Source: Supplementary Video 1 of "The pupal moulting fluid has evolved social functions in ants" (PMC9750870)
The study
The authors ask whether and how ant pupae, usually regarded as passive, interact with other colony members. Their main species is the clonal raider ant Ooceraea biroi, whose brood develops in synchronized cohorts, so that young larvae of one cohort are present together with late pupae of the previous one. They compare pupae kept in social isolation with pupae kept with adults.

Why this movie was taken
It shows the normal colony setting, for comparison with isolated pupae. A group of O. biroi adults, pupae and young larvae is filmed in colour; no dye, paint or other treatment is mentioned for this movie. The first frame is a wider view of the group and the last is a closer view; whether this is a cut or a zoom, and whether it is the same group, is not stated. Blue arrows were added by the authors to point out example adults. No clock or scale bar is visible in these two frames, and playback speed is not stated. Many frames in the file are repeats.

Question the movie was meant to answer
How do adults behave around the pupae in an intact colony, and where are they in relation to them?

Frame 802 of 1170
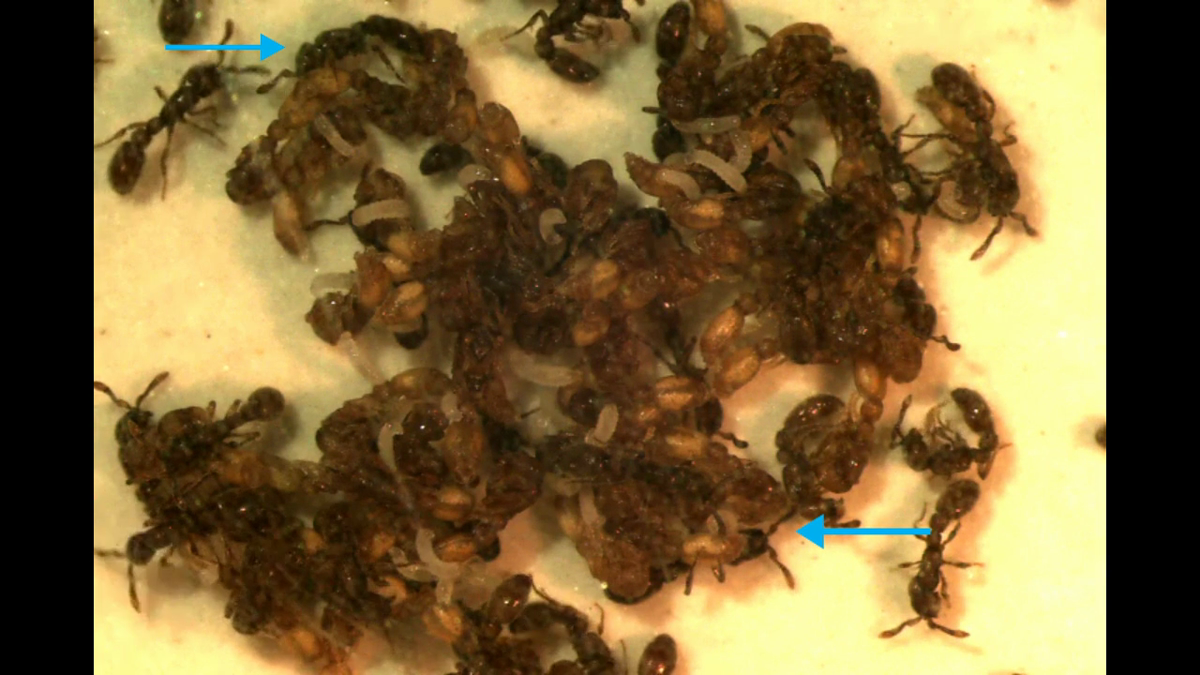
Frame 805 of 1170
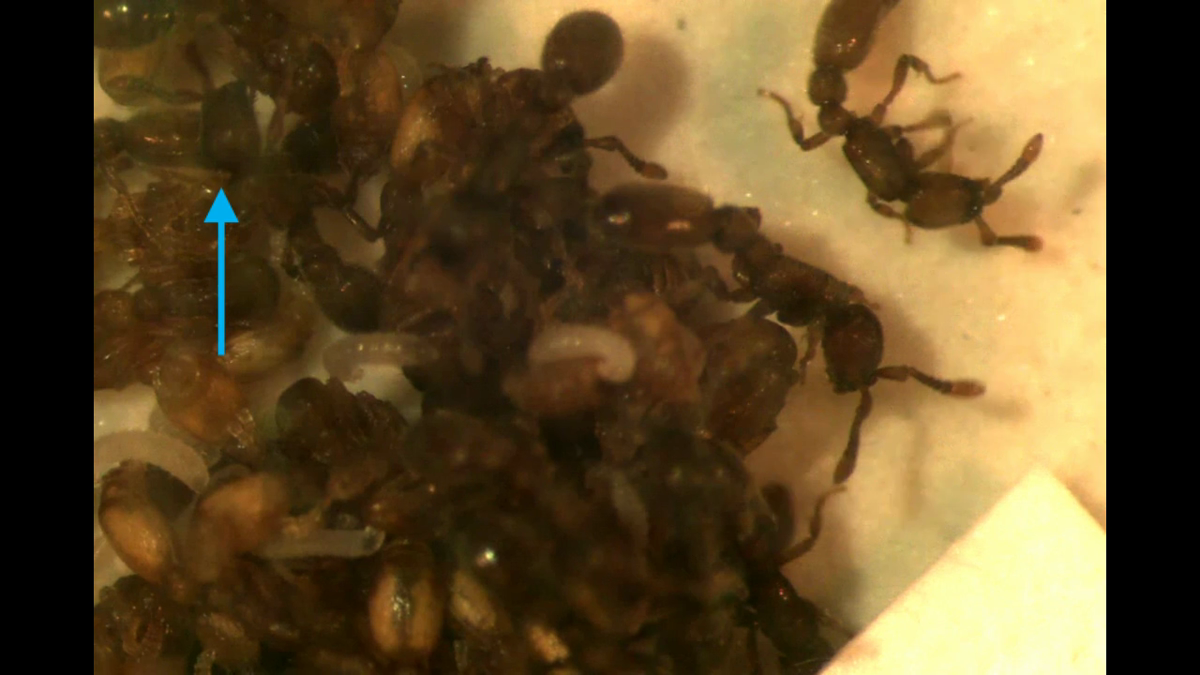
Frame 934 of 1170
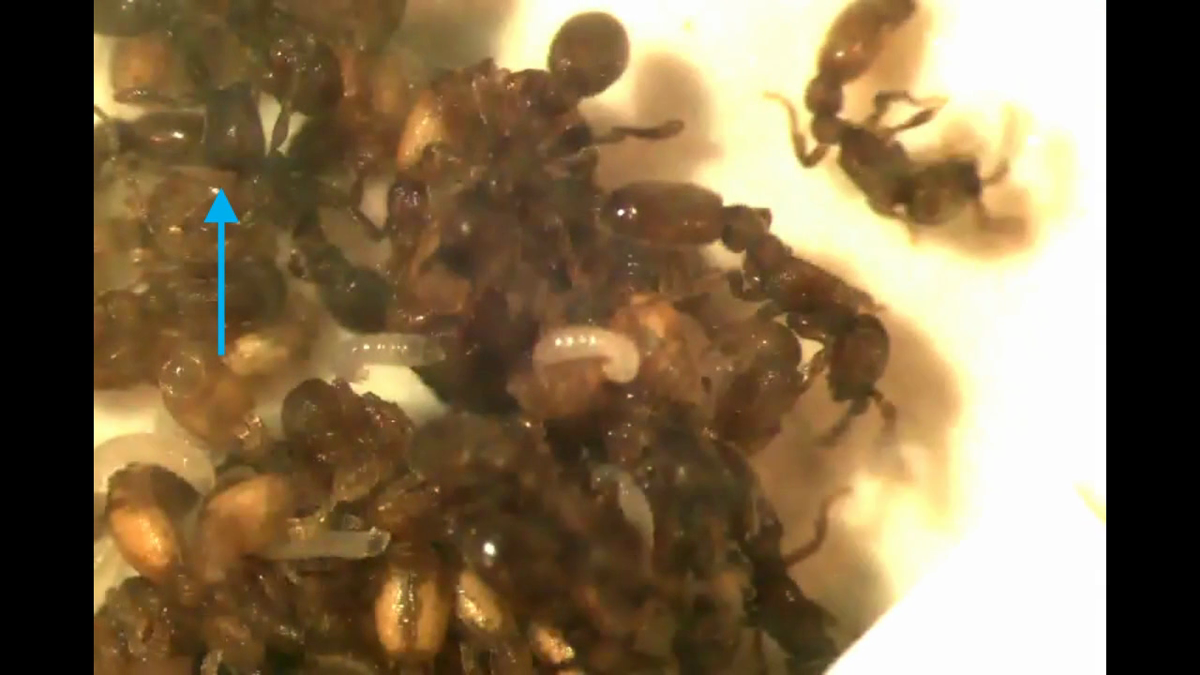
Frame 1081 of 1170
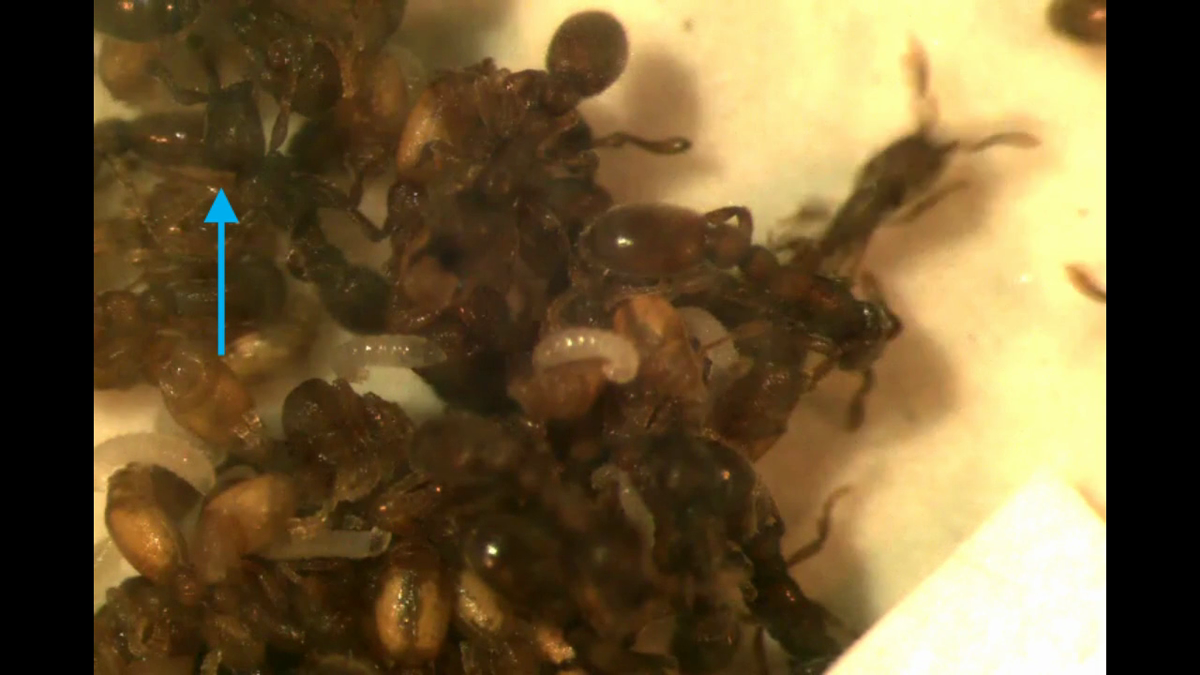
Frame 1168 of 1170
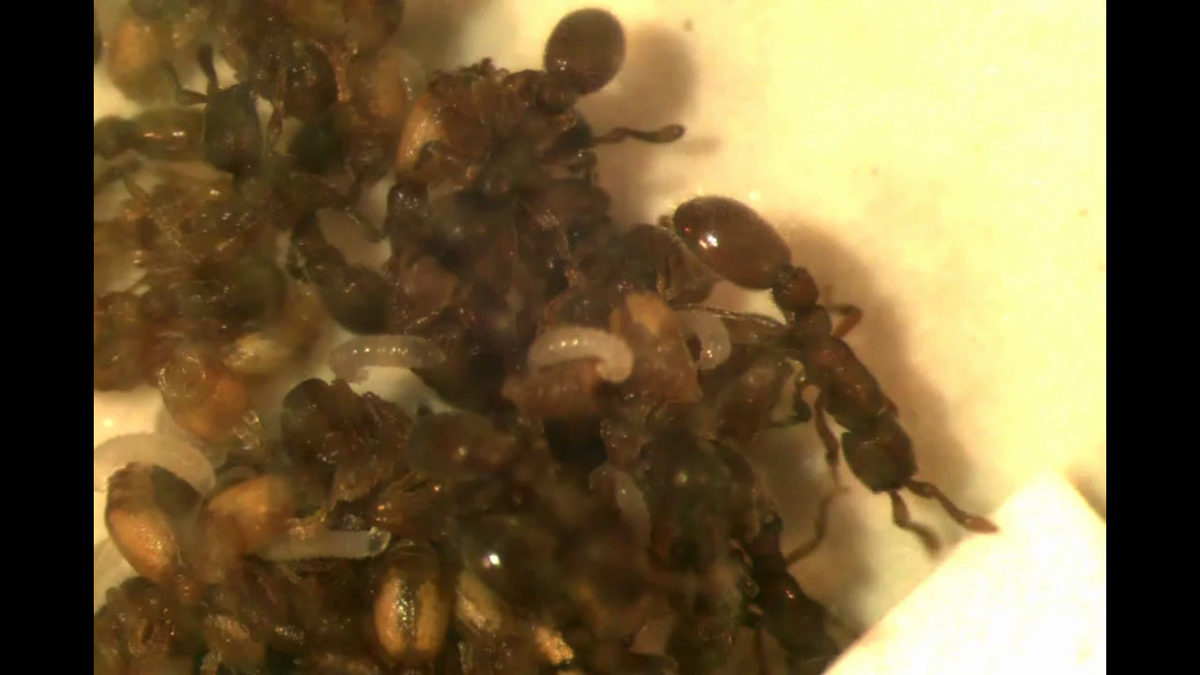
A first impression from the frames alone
One larva keeps contact with one pupa through nearby worker traffic. The larva stays curled over the same pupa in every sampled close-view frame, even as a worker pushes out of the pile nearby. Such stable contact would suit drinking from the pupal surface, but no mouthpart movement or fluid is resolved, and a parked, inactive larva would look the same.

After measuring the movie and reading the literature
A still larva rests on a pupa
In one close-up clip, one young ant larva stays curled and almost motionless against one pupa or two touching pupae while a worker climbs about beside it, which fits the source paper's statement that young larvae sit attached to pupae but does not show drinking.

First, what could not be tested. Whether this larva drinks cannot be decided: its mouthparts and any fluid are unresolved, no tracer is present, and the pupal tip, where the fluid comes out, could not be located beneath its hooked end.

The observation itself holds, for one larva in one clip. The close view is a single uncut stretch from frame 805. The larva is found in place in 182 of 182 decoded frames, and its hooked end shifts less than 3 pixels relative to its rear, on a body about 110 pixels long. Over the same stretch the worker beside it moves more than 40 pixels.

It also moves with its surroundings. When the brood is jostled, the larva shifts with the body beneath it and with the pupa on its right (x correlations 0.96 and 0.98). None of 68 patches centred more than 110 pixels away reaches 0.9. This local shared motion makes contact likely, but does not prove it. It also weakens the word 'one': the right-hand pupa fits as well as the one below.

Some measurements count against a special hold. Three other larvae in the view drift less than this one. Depending on the template, the larva slips 3 to 5 pixels against the body beneath. Its stability is therefore ordinary here, and a larva lying at rest explains it.

The other movies agree with resting on pupae, though not with any one cause. Two of three opened show larvae on or against pupae. In Video 4, whose legend says mouthparts are attached, one larva keeps its rear by a pupa while its front end swings freely. That is a single animal, but it shows that staying put need not mean feeding.

The source paper already reports the behaviour. It says young larvae are usually attached to pupae, often by the mouthparts, and infers drinking. It shows injected dye reaching a larval gut, plots most larvae on pupae on days 1 to 3, and reports better growth and survival with pupae. Extended Data Fig. 6a shows larvae on pupae. The dye check the first reader proposed was thus done for groups, not for a followed larva. The nearest other paper I opened, on pharaoh ants, gives no such contact in the passages read.

What is left as new is only the frame-by-frame stability of one larva, without a clock. The verdict: real, ordinary and already described, with feeding in this clip undecided.

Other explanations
1. Resting, not drinking at this moment. For: no body flexing beyond 3 px, no visible fluid. Against: nothing in the pixels; the dye result shows uptake over 24 h, not in a given clip. About 60%.
2. Latched by mouthparts and drinking. For: hooked end flexed toward the body beneath, the paper's text and dye-filled gut. Against: mouthparts and fluid unresolved, secretion opening not located. About 30%.
3. Lying across two pupae, or mainly on the right-hand one. For: equal or closer shared motion. Against: its outline lies over the lower left body. About 35%; compatible with 1 or 2.
4. Frozen or repeated frames. Rejected: all decoded frames differ and workers move.
5. Overlap in a top view without touching. For: single view; two bodies and larva could share one push. Against: shared motion is local (0 of 68 distant patches). About 10%.
1, 2 and 5 are alternatives.

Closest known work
PMC9750870 (source; passages and figures opened): same species and behaviour, with dye, placement and growth tests. Left over: frame-by-frame stability of one larva, a detail.
PMC13094243 (passages opened): pharaoh ant brood does better with pupae; suggests workers deliver the fluid; no larva-on-pupa contact in what I read.
PMC13692247 (passages opened): sensory organs of the O. biroi larva; nothing on resting on pupae in what I read.
PMC13079936 (passages opened): larval volatile that inhibits egg laying; a different question.
PMC3404993 (abstract only, not opened): Pheidole rhea larvae hung from nest walls by anchor-tipped hairs; a lead for non-feeding ways of staying put.

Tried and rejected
Frozen-frame artefact: rejected. Naming the single pupa held, by shared motion: failed, both neighbours fit. Swallowing rhythm: a small-patch run found spectral peaks as strong or stronger in control tissue, and its 12.7 px head-to-mid range is larger than in any other run; I take that range as patch mismatch, since larger templates gave under 3 px. Tracks of the second larva and of the right-hand pupa's lower part: poor correlation, not used. Cut counting in Video 4: threshold too low after frame 906. Real elapsed time: no clock or playback speed found.

